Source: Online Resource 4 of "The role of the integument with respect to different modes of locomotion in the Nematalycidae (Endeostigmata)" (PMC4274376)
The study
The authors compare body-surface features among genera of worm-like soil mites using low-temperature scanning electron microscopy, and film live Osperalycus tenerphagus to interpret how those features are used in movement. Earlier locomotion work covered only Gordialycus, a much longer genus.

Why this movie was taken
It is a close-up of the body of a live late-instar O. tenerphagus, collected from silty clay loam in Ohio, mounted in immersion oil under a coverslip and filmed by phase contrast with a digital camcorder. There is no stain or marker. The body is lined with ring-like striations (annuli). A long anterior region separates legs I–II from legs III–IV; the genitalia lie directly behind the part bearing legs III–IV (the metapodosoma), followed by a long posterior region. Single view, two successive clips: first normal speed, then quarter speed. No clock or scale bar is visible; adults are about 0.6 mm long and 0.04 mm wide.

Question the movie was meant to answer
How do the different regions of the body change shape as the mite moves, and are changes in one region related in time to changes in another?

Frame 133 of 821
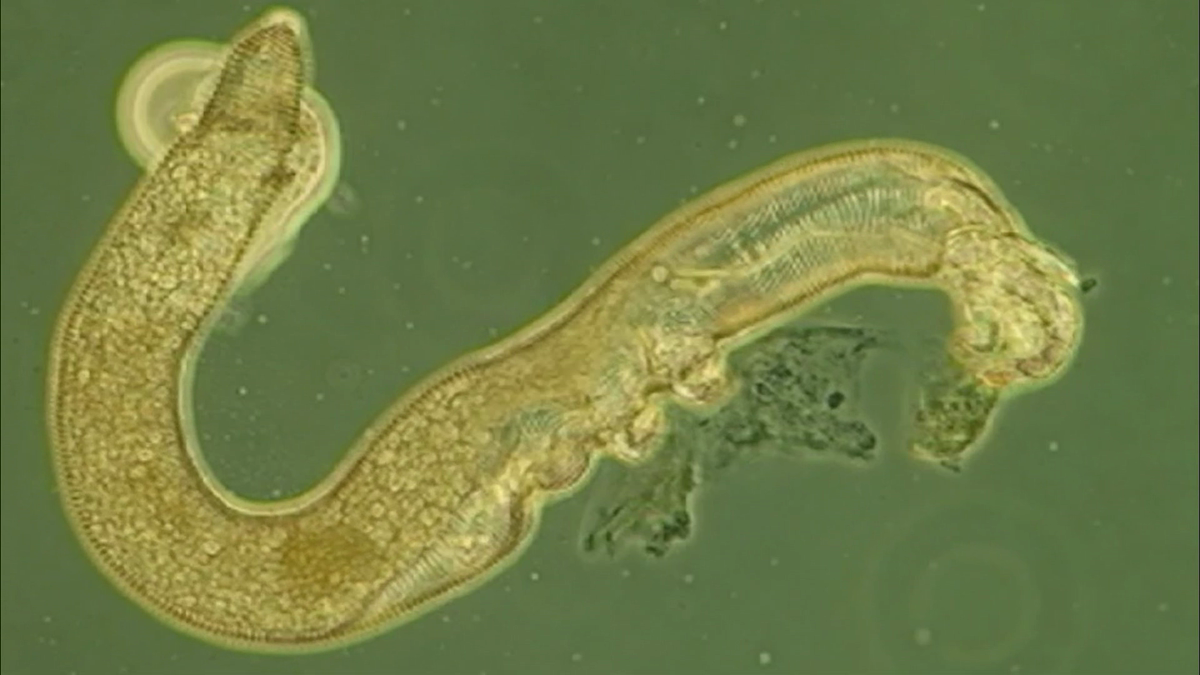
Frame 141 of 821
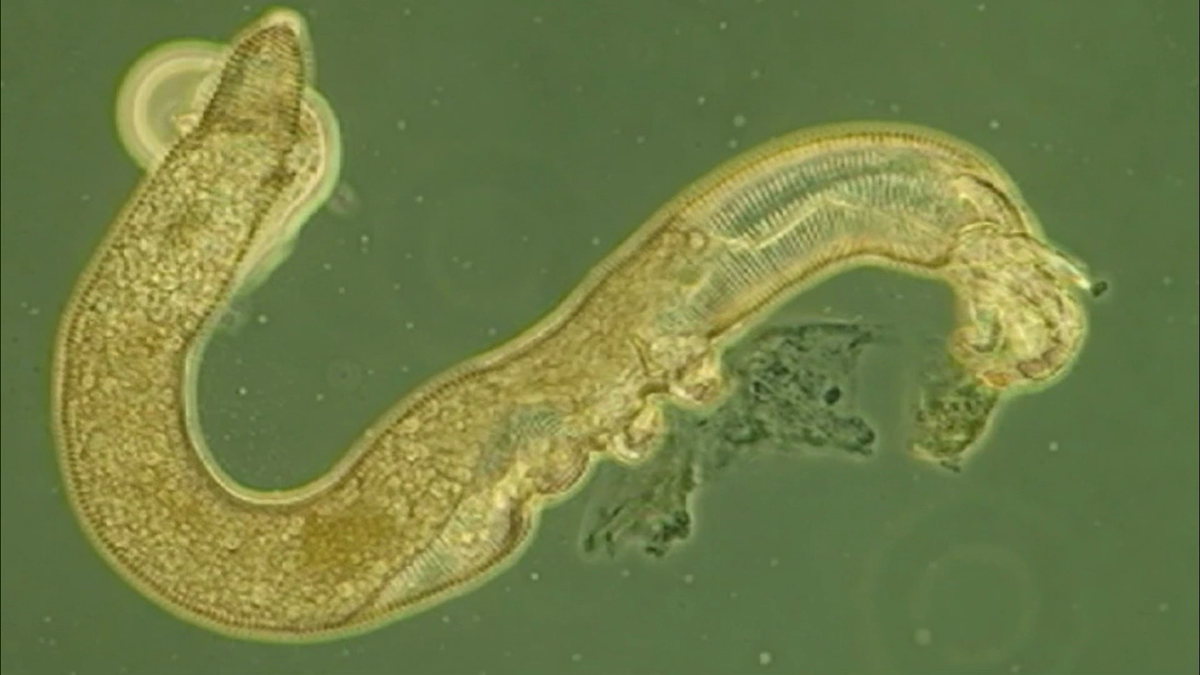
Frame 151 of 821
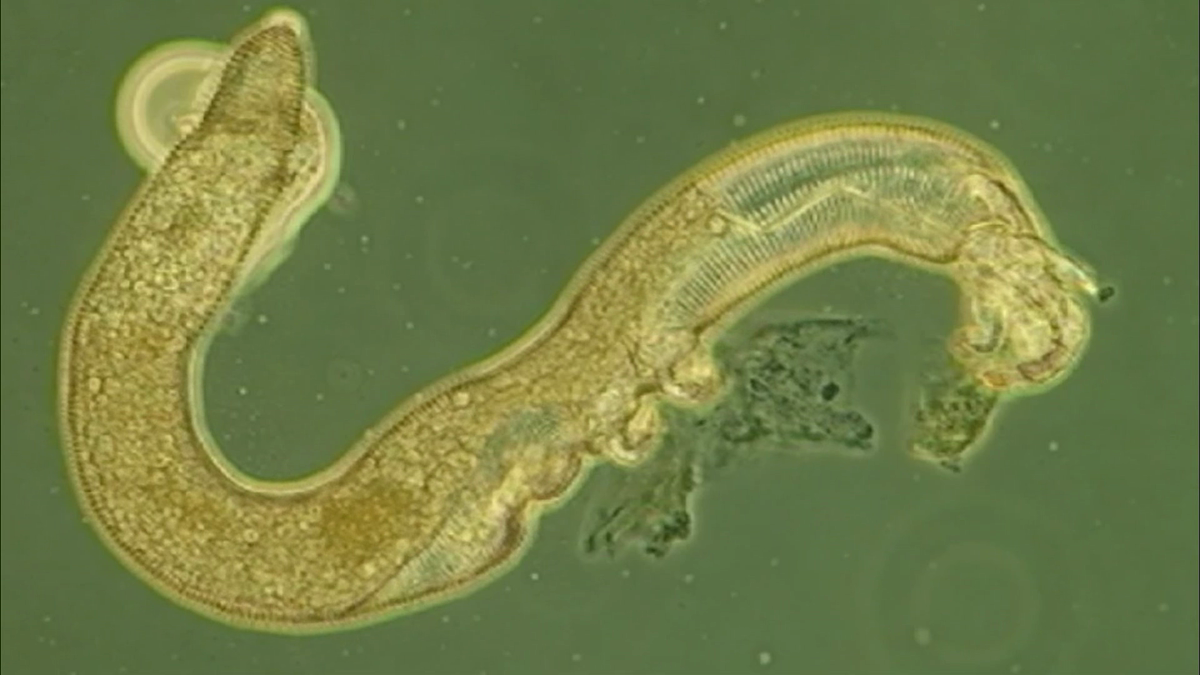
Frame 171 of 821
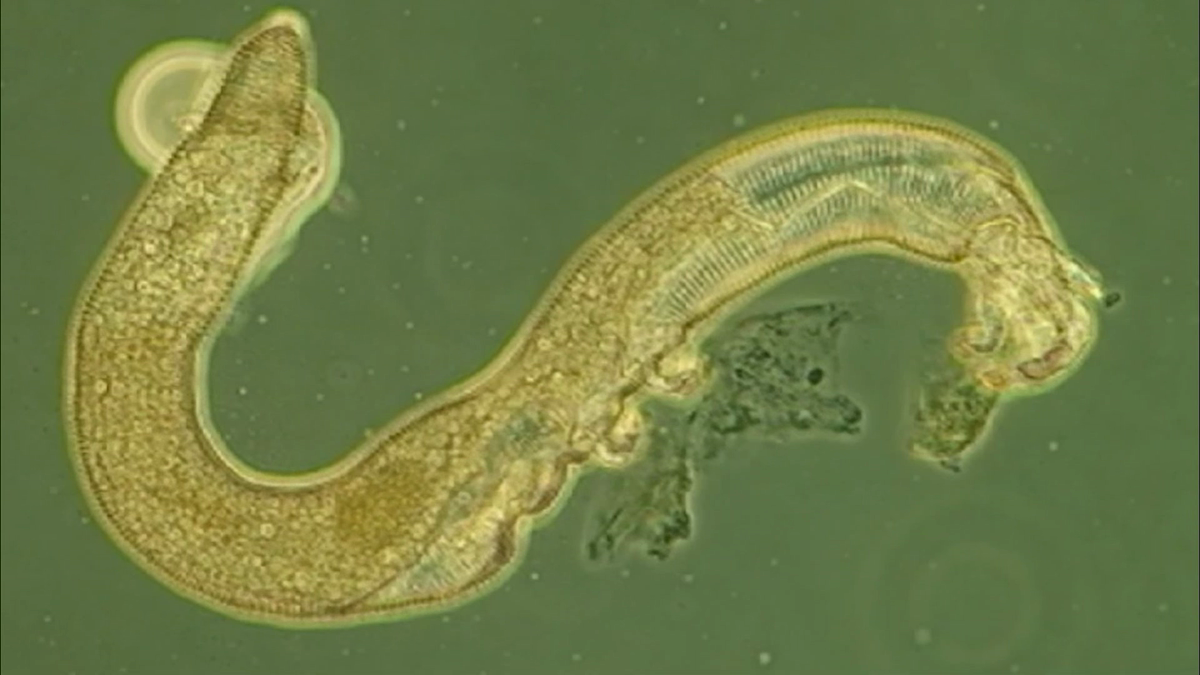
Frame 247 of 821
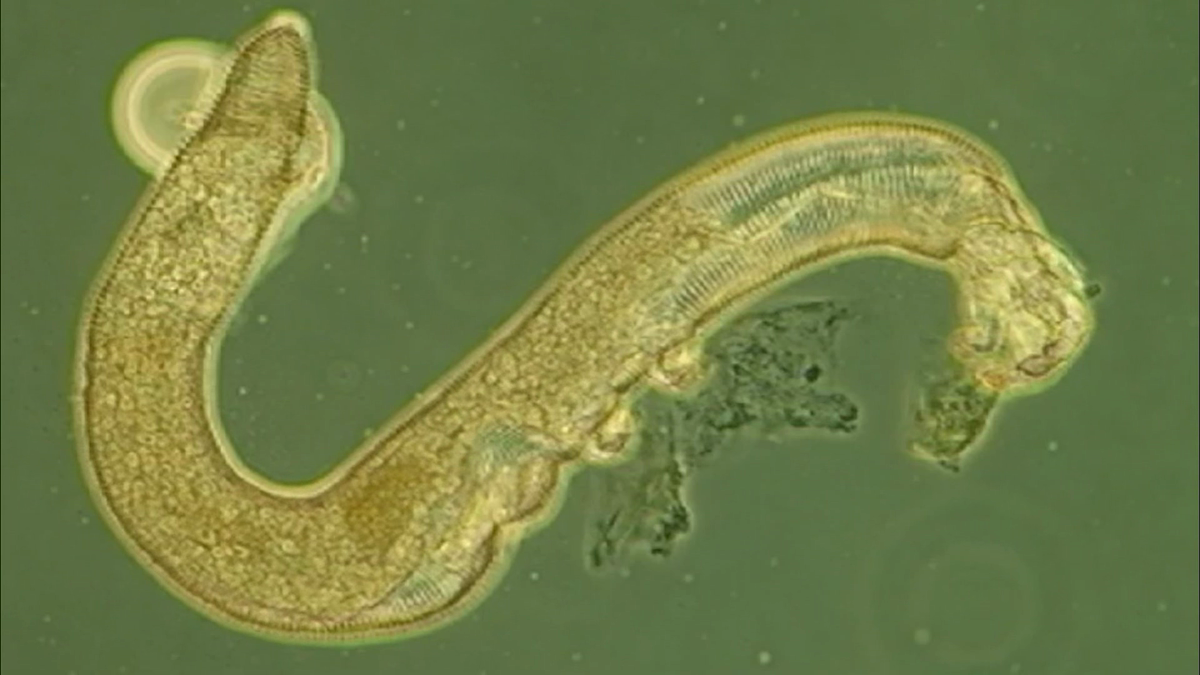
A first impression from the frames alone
The anterior region lengthens greatly with almost no change in width. Seen: the region lengthens by roughly 40% (earlier measurement) while it fills and arches, yet its width hardly changes. Annuli become sharply visible over a longer stretch. A closed constant-volume cylinder would thin as it lengthened, so volume must be arriving from behind. Inference: the ring-like annuli may act as hoops that resist widening and unfold lengthwise, turning transferred volume into length. That would give the integument a direct mechanical role.

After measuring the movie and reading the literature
Mite's front lengthens by unfolding, not thinning
In one filmed event, a worm-like soil mite made its front region more than half longer without narrowing at mid-length, as its skin rings spread apart and body contents moved forward from behind, a mechanism the source paper already describes.

This rests on one extension-and-return in one mite. The second clip replays frames 109-218 at quarter speed, and none of the three other movies resolves the annuli. Depth, skin folds, pressure and wall stiffness cannot be measured here.

Within those limits the observation is real. The region between legs I-II and leg III lengthens from 256 to 406 px, a factor of 1.59, more than the reported 40%. Its mid-width changes by no more than 1.5% at three segmentation thresholds. A closed round cylinder would have thinned to 0.79. Constancy is not complete: width rises 5% three quarters of the way forward and 11% beside the neck.

The volume appears to come from behind. An internal droplet moves forward past leg III. Projected area in front rises by 61-63%, area behind leg III falls by 11%, and the whole outline changes by 0.4% at each threshold. Because the total is steady, the near-perfect opposition of front and rear areas is not independent evidence. The head also gains a little.

The first reader's refutation, constant annulus spacing, was tested. As the region shortens, rear dorsal spacing falls from 8.4 to 6.4 px while length divided by spacing stays within 61±5 in 14 of 16 frames. At the front edge it holds in 9 of 11 frames with a strong peak; the last two disagree. In the shortest state it could not be confirmed: only 2 of 28 early rear frames, and none at the front, show that count. So spacing is not constant, but about half of the length range is untested. Unfolding between rings is inferred, not seen. That the rings act as hoops fits an animal without circular muscles and remains untested.

The source paper already gives the main result: skin between annuli straightens so that they push apart, pressure comes from constricting another region, and annular regions extend with no change in body diameter. Figures 6 and 7 show the constriction and the scheme. Fluid-driven lengthening of reinforced tubes is also modelled for sea-star tube feet. Only the measurements are added.

One lead remains. Posterior area falls at nearly fixed width, and annuli close clearly on one of three posterior stretches, weakly on another and not on the inner edge. The posterior region may supply much of the volume; I give that 0.4. The finding as handed in is sound, ordinary for this animal and already in print.

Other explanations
1. Change in depth toward the coverslip supplies the volume. For: depth is unseen and the mite is mounted under a coverslip. Against: without inflow, depth would have to fall by over a third at fixed width, while contents visibly move in and area behind falls. About 0.05 as the main cause.
2. Rolling, bending or landmark slip imitates lengthening. For: the region arches, and the dorsal arc is noisier than the ventral one. Against: both arcs lengthen and annulus spacing, which does not use the landmarks, changes with them. About 0.03 as the main cause.
3. Elastic stretch of cuticle instead of unfolding. For: spacing cannot separate them, and the paper allows some elasticity. Against: coarse wrinkles in the short state suggest slack skin, by eye only. About 0.1 as the main cause.
4. Width held by dorsoventral muscle or the coverslip, not by hoops. Not excluded; about 0.35.

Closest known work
PMC4274376 (opened): same animal, same movie, same unfolding mechanism, same statement of unchanged diameter. Left as new: only the numbers, and the untested hoop wording.
PMC11177778 (opened, passages read): models of hydrostatic skeletons, including sea-star tube feet extended by fluid from an ampulla, with fibre winding maintaining a cylindrical shape. Same: a second chamber supplies volume. Differs: helical fibres, not folded rings; a model.
PMC10299372 (opened, passages read): annulated worm-shaped bodies shared by Nematalycidae and gall mites; the passages returned hold no locomotion measurement.
Haupt and Coineau 1999 (Gordialycus integument), cited by the source paper, was not opened.

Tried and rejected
A first spacing script gave no output. Unwhitened spectra gave peaks at the 12 px band edge, replaced by whitened spectra. Even whitened spectra disagree with constant count in the short state and at the front edge in frames 283-301 (46; a check: 44 and 50). Ventral spacing was unusable outside the extended state. The lag test of waist against anterior area hit the edge of its search range, so waist timing is not settled. The dark-line halo correction failed; threshold changes were used instead. The -0.99 correlation between front and rear area is not independent evidence, since a steady total nearly forces it. Clip 2 was not counted as a repeat.

